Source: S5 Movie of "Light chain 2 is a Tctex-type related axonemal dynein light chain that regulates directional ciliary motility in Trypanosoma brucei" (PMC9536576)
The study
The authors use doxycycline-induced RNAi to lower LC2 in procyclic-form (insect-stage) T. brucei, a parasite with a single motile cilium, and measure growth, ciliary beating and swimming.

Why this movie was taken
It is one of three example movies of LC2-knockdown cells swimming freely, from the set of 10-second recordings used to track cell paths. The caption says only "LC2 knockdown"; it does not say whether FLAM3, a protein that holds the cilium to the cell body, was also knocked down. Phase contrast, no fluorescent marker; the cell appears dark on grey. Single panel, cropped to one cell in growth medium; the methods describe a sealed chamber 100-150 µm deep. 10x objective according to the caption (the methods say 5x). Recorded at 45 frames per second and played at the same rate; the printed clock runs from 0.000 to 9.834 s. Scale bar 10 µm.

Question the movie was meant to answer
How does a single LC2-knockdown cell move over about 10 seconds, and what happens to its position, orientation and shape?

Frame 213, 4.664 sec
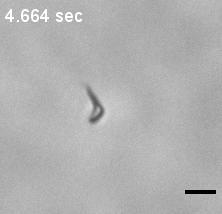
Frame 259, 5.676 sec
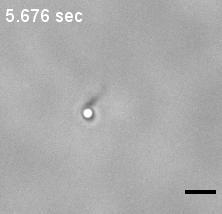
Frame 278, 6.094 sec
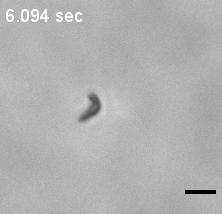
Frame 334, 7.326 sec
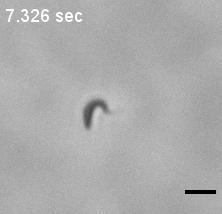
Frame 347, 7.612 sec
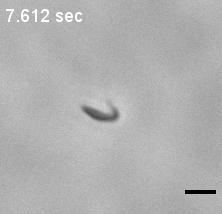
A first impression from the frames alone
Curvature looks bistable: long one-sided holds end in abrupt flips to the opposite sense. Seen: the cell holds one sense of bend at about 3.6-4.25 s and the opposite sense at about 4.66-4.93 s. Late in the movie it holds one sense at about 8.03-8.25 s, the reverse from 8.58 to 9.64 s, and has flipped again by 9.83 s. Holds change little over consecutive frames, while the clear base-to-tip flips take about 0.2-0.3 s. Successive flip onsets are about 1.0 s apart (3.26 and 4.27 s) and about 1.4 s apart (8.25 and 9.64 s), far slower than the roughly 11 per second trains. Inference: the axoneme may be switching between two bent states, as if dyneins on opposing doublets were stuck in a tug-of-war, rather than beating weakly. The flip at about 5 s could be a roll of a fixed bend instead.

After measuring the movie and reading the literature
Tumbling trypanosome locks bent, then bends the other way
One trypanosome with less of a dynein light chain repeatedly holds its body in a strong curve, for up to 1.3 seconds, until a bend of the opposite sense sweeps through in about a tenth of a second; this looks like the known locked posture of tumbling trypanosomes, and a true two-state switch is not shown.

Two tests that a bistable reading needs are missing or came out against it. No marker fixes the cilium side, so bend sense in the cell's own frame is unknown, and there is no uninduced free swimmer. The two-humped bend distribution, significant in this cell (p=0.001), is absent in the other tumbling-prone knockdown, S4 (p=0.80).

The held bends themselves are real in this one cell. Nine one-sided runs were counted, four lasting at least 0.75 s, including +78 degrees at frames 154-198, -78 at 347-381 and +80 at 385-443. The bend drifts by at most 2.4 degrees per frame in the holds measured and 18-20 in the two sharpest flips. A mid-body reversal takes about 0.1 s, and the spacings of 1.2 and 1.4 s are close to the first reader's. Six of seven closely spaced changes reverse sense (a check for five of six; the last at 443-447).

At 345-388 a bend enters from the tip, stalls, and goes back out through the tip while the opposite bend rises behind it. Three of five flips examined contain strong, separated opposite bends at once, which a rolling fixed curve would not give. The flip near 5 s does not pass this test and may be a roll, as the reader suspected. Of seven transitions, four run base-to-tip, one tip-to-base, two are unclear.

The likeliest account is tumbling by beat reversal. Wild-type procyclic tumblers lock the proximal flagellum, bending the cell by about 90 degrees (PMC6737910), and Leishmania beat switching starts with a forward wave that stalls and turns back (PMC7595685). The match is imperfect: that lock was described on a 100 ms timescale with a 5 Hz reversed tip beat, and I could not show a reversed tip beat in the holds. The source paper classes S5 as a tumbler and measures dwell in each beat direction, not dwell in a bend sense.

Measurements against two fixed states: the bend migrates during holds; over the whole movie it spends less time near its extremes than a sine wave would; frames 27-150 beat fairly normally; transitions arrive from both ends. Holds recur in S4 and weakly in S9, an over-expresser, but alternation of sense does not recur convincingly in any of five movies opened, two of them untestable.

What is left as new is narrow: long holds of both senses in a single tumbling cell, where Leishmania shows one polarity. Tug-of-war between dyneins is untested, and LC2 cannot be named as the cause.

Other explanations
1) Two-state (bistable) axoneme, opposing dyneins in tug-of-war (about 10%). For: S5's two-humped bend histogram exceeds phase-randomised surrogates (coefficient 0.56, 95th percentile 0.49, p=0.001); late holds are of similar size (-78, +88 deg). Against: one cell; S4, the other tumbling-prone knockdown, gives p=0.80; the surrogate test rejects only a linear random wave, so a mixture of beating and stalls passes too; less time near extremes than a sine wave overall; the bend migrates in holds; transitions come from both directions. Dynein activity is not read out. 2) Roll of a fixed bend: about 5% for the 381 and 443 flips; about 40% for 226-232, where opposite bends barely coexist (21/18 deg) and a side-view loop is present. A roll within a hold cannot be excluded, so the bend sense in the cell's own frame is unknown. 3) Surface contact (about 5%). For: little displacement. Against: the axis swings from -89 to 0 deg in 301-345 and the cell turns end-on. 4) Tracing artefact: rejected for 150-200 and 347-448, not for 250-330. 5) LC2-specific effect: untested.

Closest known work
PMC6737910 (opened; Walker & Wheeler 2019), nearest: in tumbling procyclic T. brucei (75% of 28) the proximal flagellum is locked, curving the cell by ~90 deg, while the distal half beats base-to-tip at ~5 Hz; likened to outer-arm DNAI1 and LC1 knockdowns. Same: the locked bend, its size, reorientation. Differs: lock on a ~100 ms timescale, and no change of lock sense described in the passage; left as new are holds of 0.8-1.3 s and alternating sense in one cell. PMC7595685 (opened; Wang 2020): Leishmania switching begins with a tip-to-base wave that stalls and reverses, tip waves failing to pass it; same as 345-388. Differs: genus, and fixed polarity of asymmetric and static bends. PMC3499580 (opened; Heddergott 2012): alternating and superposed opposing waves, halts and hook-like waveforms cause tumbling in trypanosomes. PMC11971395 (opened): Leishmania mutants with more base-to-tip or aperiodic/static movement. PMC6249098 (abstract only): switching hypothesis. PMC9536576: source.

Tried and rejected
First tracer locked onto background in S5, replaced. Duplicated frames: none. Two-humped distribution tested against 2,000 phase-randomised surrogates: S5 p=0.001, S4 p=0.80, S9 p=0.03, so not a general knockdown property. Time at extremes against a sine wave: 345-448 only slightly more extreme (0.56 vs 0.51 above 0.7 of amplitude; 0.12 vs 0.26 in the middle), 150-228 and the whole movie not (0.38 and 0.32). Tip-wave direction in holds: too weak at 45 fps to call reversed. S1 and S7: not usable as controls. LC2 specificity: dropped.

